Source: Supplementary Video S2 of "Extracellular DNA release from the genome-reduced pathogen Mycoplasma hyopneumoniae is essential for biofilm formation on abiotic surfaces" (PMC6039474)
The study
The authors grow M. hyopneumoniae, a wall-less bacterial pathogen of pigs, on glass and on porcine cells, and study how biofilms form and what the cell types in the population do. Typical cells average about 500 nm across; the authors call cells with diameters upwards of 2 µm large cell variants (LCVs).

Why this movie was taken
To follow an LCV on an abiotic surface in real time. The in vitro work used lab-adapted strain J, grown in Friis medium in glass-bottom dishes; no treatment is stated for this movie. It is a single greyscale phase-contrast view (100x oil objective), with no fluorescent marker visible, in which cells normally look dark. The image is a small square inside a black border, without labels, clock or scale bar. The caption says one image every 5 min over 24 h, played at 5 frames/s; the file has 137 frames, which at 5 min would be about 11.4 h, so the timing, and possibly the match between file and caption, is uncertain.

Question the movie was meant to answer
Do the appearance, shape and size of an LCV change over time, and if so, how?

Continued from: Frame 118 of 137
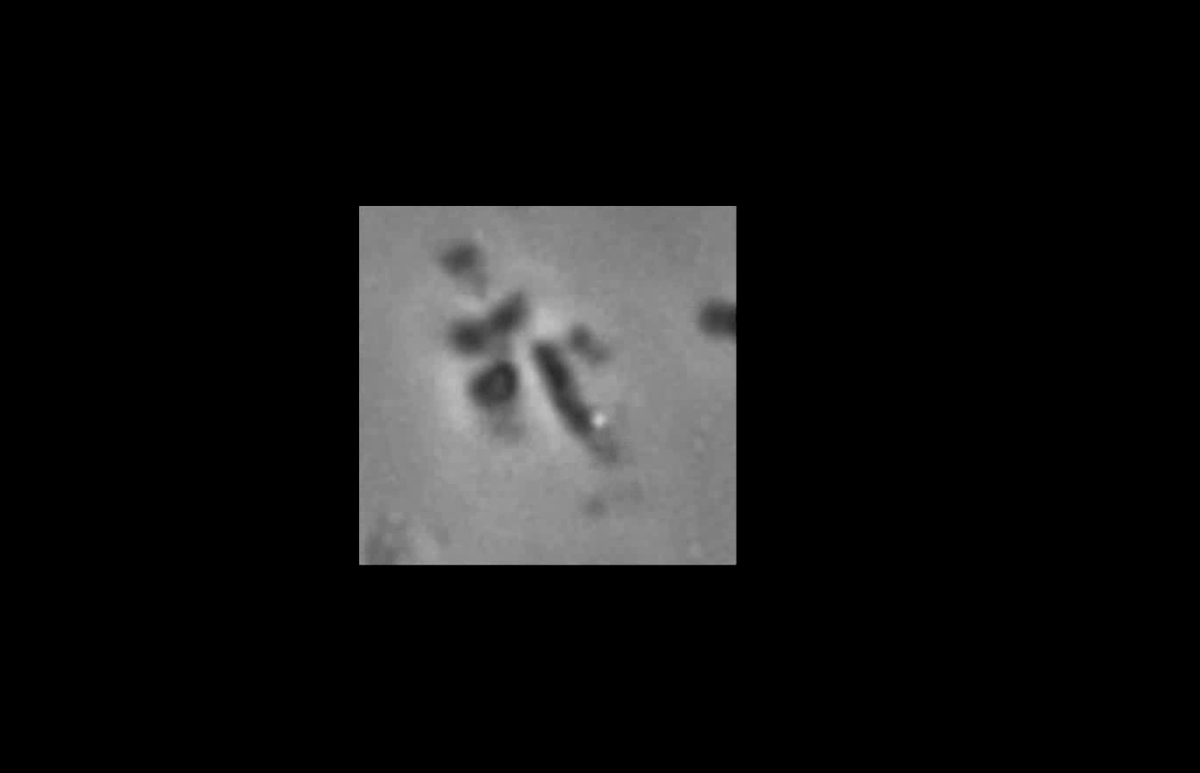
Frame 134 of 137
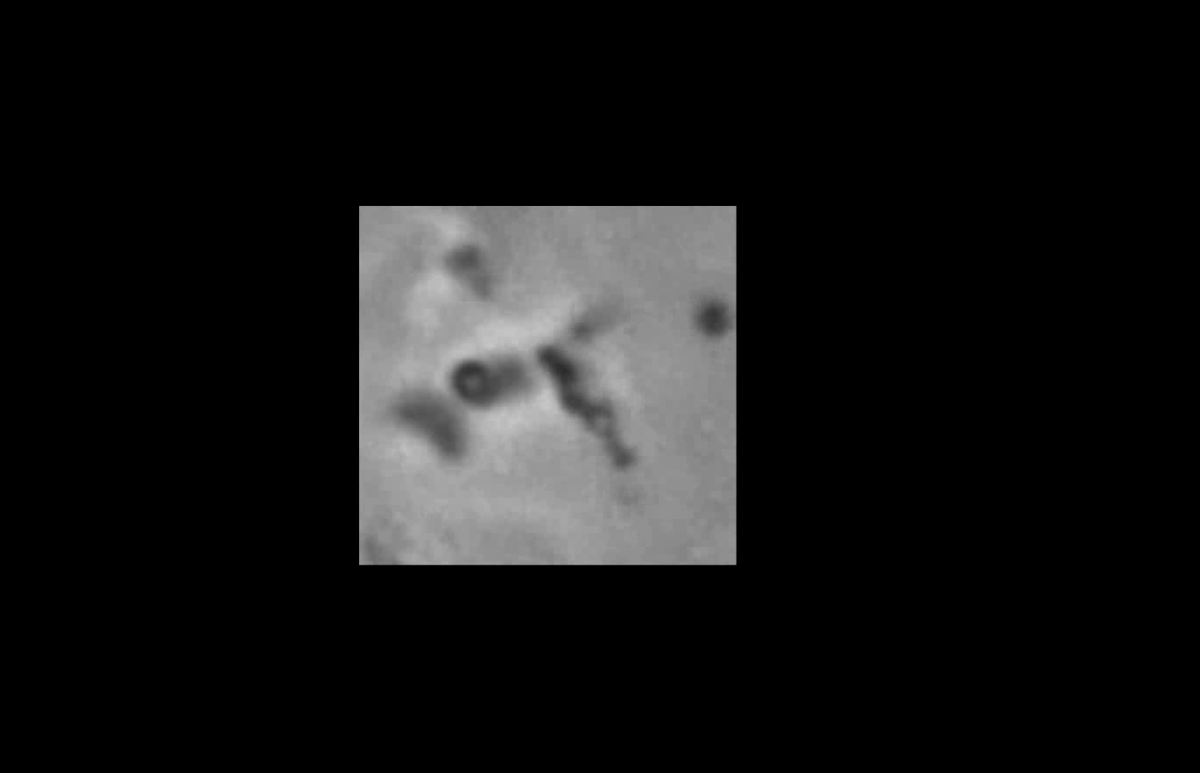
The former LCV turns back from a nearly smooth rod into an uneven, beaded chain, probably because thin, slack membrane forms swellings and necks around an anchored middle. The upper lobe stays thick, while the lower half becomes kinked and narrower by the current frame. The end body darkens into a distinct knob but does not pinch off. Some of this relief could be rotation or better focus: the granule loses its bright glint and now sits in a small dark loop, which could be membrane around it or an optical ring.

The upper arm is continuous with the lobe again early on, so the broken neck I suggested at frame 118 is unlikely. It then folds in, shortens in projection and swings out, ending blurred beyond a faint gap.

The microcolony's joined cells swing widely around its round cell, whose blurred tail briefly touches the LCV without visible fusion. The round cell's pale centre vanishes and returns, leaving a dimple, vacuole or focus effect possible. The distant body now looks round, having turned end-on or lost its partner.

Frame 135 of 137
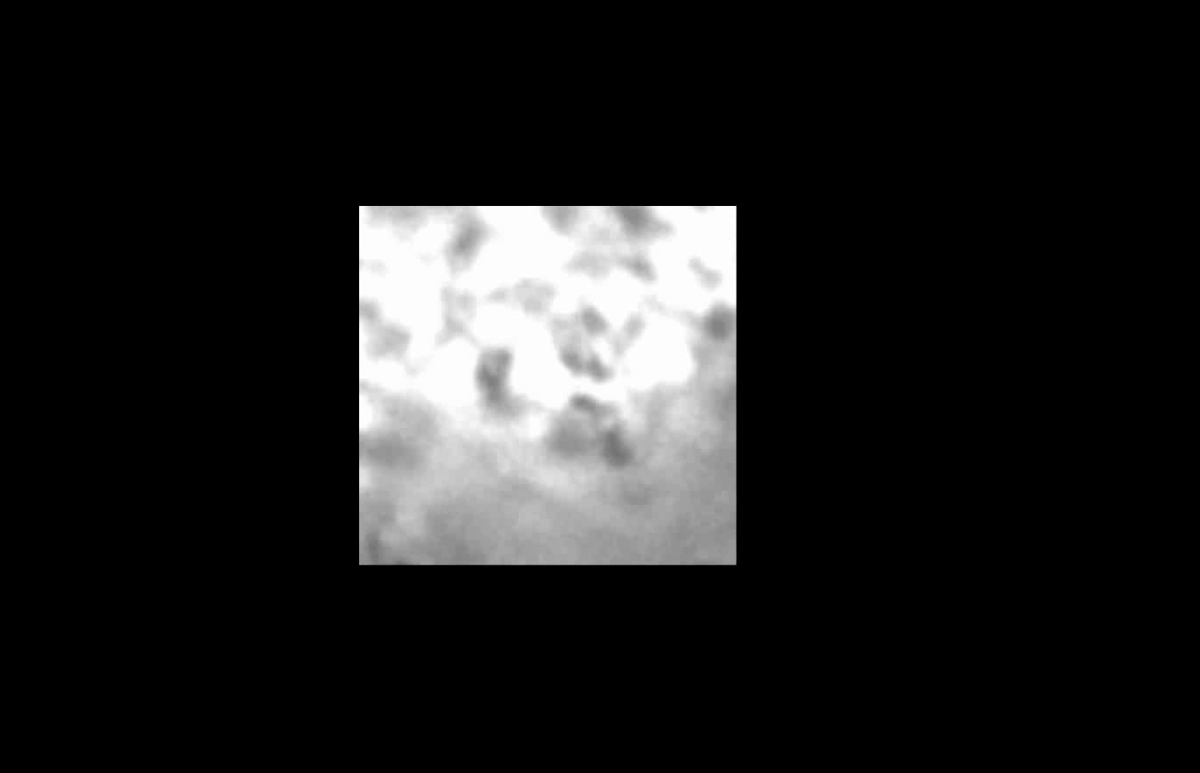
A large aggregate has probably drifted over the sparse cells. Within one frame, many blurred bodies, some joined by faint strands, surround the former LCV and microcolony under intense brightness. Local growth could not plausibly produce so many so quickly. A floating clump of cells, shed biofilm or debris fits better, and the earlier haloed object was also transient.

The former LCV now appears as separate dark pieces, but its granule-end knob keeps its place, so that end probably remains anchored. Saturated light could erase thin necks and overlying bodies could mimic fragments, including the pale round one beside its lower half. Break-up of the remnant is therefore possible but not shown.

The microcolony's round cell and blurred tail are replaced by one upright, elongated body, probably turned or overlapped rather than fused. The distant round body barely moves, so the whole field has not been displaced. Whether the beaded chain survives depends on it reappearing once the view clears.

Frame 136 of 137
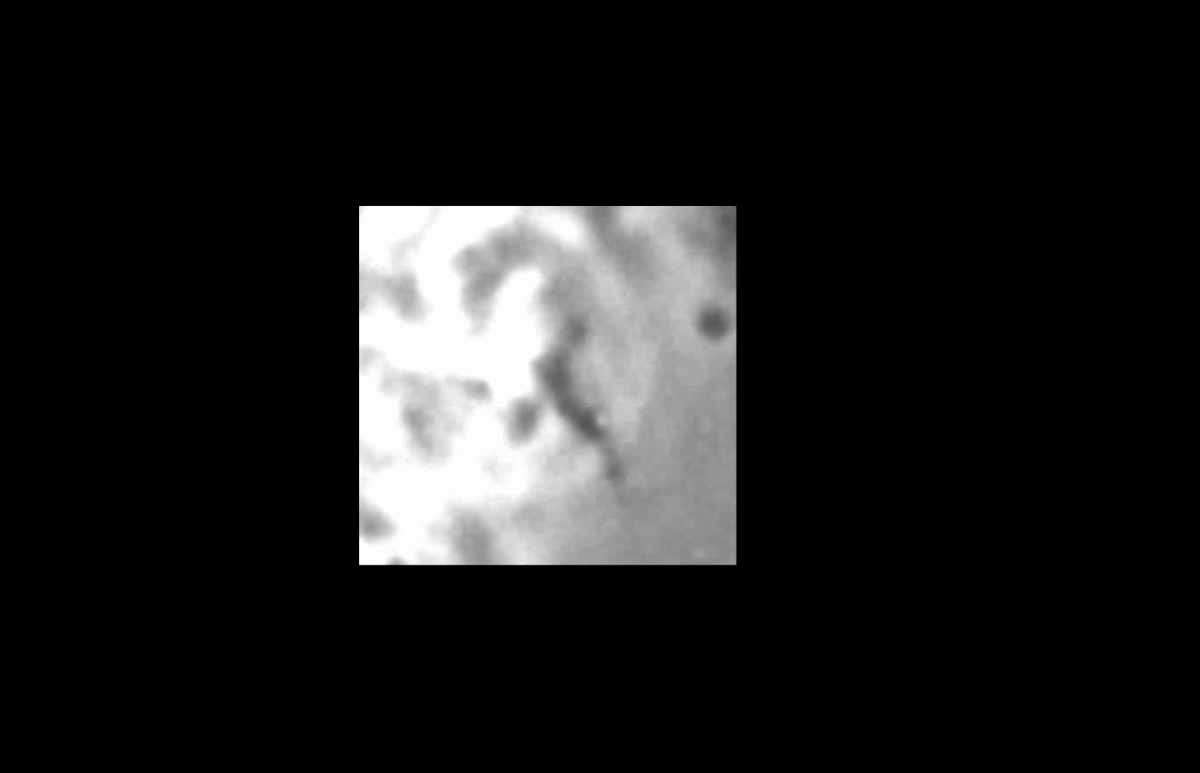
The former LCV persists as one anchored, elongated remnant, so the break-up I left open one frame ago now looks unlikely. Its separate dark pieces are again a continuous, uneven chain running from the thick upper lobe to a thin, paler tail at the granule end. The bright light and overlying bodies had therefore probably hidden its links. The pale round body beside its lower half is gone, as expected of something passing over it. The upper bead lies just off the lobe with a faint connection, but a blurred arch crosses there, so attachment is uncertain.

The aggregate has shifted within one frame: its blurred bodies and glare now lie mainly over the microcolony side. That speed supports drift rather than growth. The distant round cell keeps its place and sharpens, so surface-held cells are not swept along. An oval body now sits between the microcolony's former position and the LCV; it could be the displaced round cell or part of the aggregate. No fusion is visible.

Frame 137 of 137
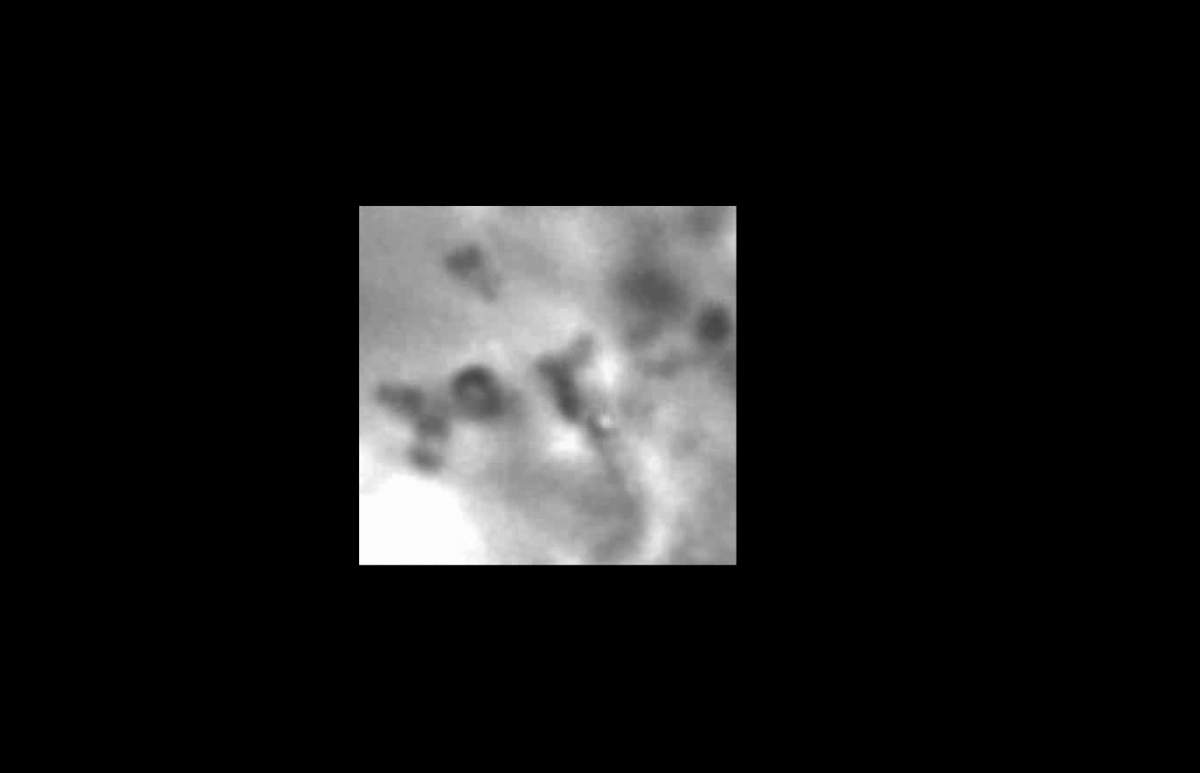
The microcolony and the former LCV both outlast the passing aggregate, whose glare and blurred bodies have largely cleared within one frame, again as drift would do. The microcolony's round cell is back with its pale centre inside a dense rim, beside a bent chain of smaller cells. The elongated body at frame 135 was therefore probably overlap or a turn, not fusion. The pale centre's persistence keeps a dimple or vacuole possible, though focus still matters.

The former LCV's upper arm again runs continuously from the thick lobe, making the detachment left open one frame ago unlikely. Its lower half narrows sharply beside the granule, and the tail fades to a faint strand over a large blurred body. Defocus or masking could explain this, so loss of the end body is not shown.

Over the movie, this LCV probably fused with its partner and rounded, then abruptly lost most of its density, probably becoming a leaky ghost, and crumpled into a beaded, elongated remnant. Division was not seen, and the remnant had not disappeared by the end.

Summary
*M. hyopneumoniae* lacks a cell wall, so membrane area, volume, adhesion and any internal scaffold set its shape. Times assume 5 min per frame, the interval on the clocks of the two companion movies, so this file covers about 11.3 h, perhaps as an excerpt of the stated 24 h.

The LCV began round and dense, joined to a smaller body, and widened slightly by frame 25 (2 h). At frame 30 (2.4 h) one outline enclosed both, probably through fusion. The merged cell bent and dimpled, then rounded by frame 48 (3.9 h). Between frames 50 and 51 (4.2 h) its darkness fell by more than half at nearly constant width, while neighbours stayed dark: it probably leaked its contents and became a ghost. By frame 65 (5.3 h) it was a pale, angular envelope with a denser rim. It notched and contracted to about three-quarters of that area by frame 82 (6.8 h), then became a narrow, beaded remnant that persisted to frame 137 (11.3 h). Its later chain-like and smoother outlines partly reflect rotation and focus.

An immobile granule, probably on the glass, marked the anchored end, while the flexible arm swung passively. Nearby cells rearranged, and drifting aggregates came and went.

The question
Yes: the LCV's appearance, shape and size all changed. It went from a dense sphere (frame 1) through probable fusion (frame 30) and rounding (frame 48) to a pale ghost (frame 51), an angular envelope (frame 65), a two-lobed body (frame 82) and a slender, beaded remnant (frames 99–137). This fits the caption's conversion of an LCV to a ghost cell. Its "complete degradation" is not reached here, because a remnant is still present at the end.

Projected area rose, then fell, but outlines cannot give volume exactly, because flattening, rotation and focus also matter. Without a scale bar I cannot confirm the 2 µm threshold. Leakage is inferred from lost phase density; nothing here reports membrane integrity or viability. This is one cell, and late frames are partly obscured.

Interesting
First, fusion may enlarge LCVs. The notch vanished within one frame and did not return, and the rounded cell was only about 4% wider than the two cells would make at constant volume. I am moderately confident. Mixing two differently labelled populations and looking for membrane and cytoplasm mixing would test it.

Second, the ghost formed in one 5-min step after hours of gradual shape change. The LCV in Video S1 did the same: its darkness halved in one frame, then faded toward that of the medium within four, while attached cells stayed dark. Abrupt membrane failure is the likely cause, with moderate to high confidence; what triggers it is unknown. Fusion about 1.7 h earlier could be related or coincidental. A membrane-impermeant DNA dye with a cytoplasmic marker, imaged faster, would show whether leakage and paling coincide.

Third, the ghost kept its rim and later folded into beads without further loss of total darkness, which suggests collapsing membrane more than continued leakage. In *Listeria* L-forms, beaded membrane tubes carry cytoplasm and can yield progeny (PMC5123018), but here the beads formed after the contents were probably lost, so debris seems likelier (low confidence). Photobleaching one bead would test continuity, and DNA and viability stains would show whether any bead could become a cell.

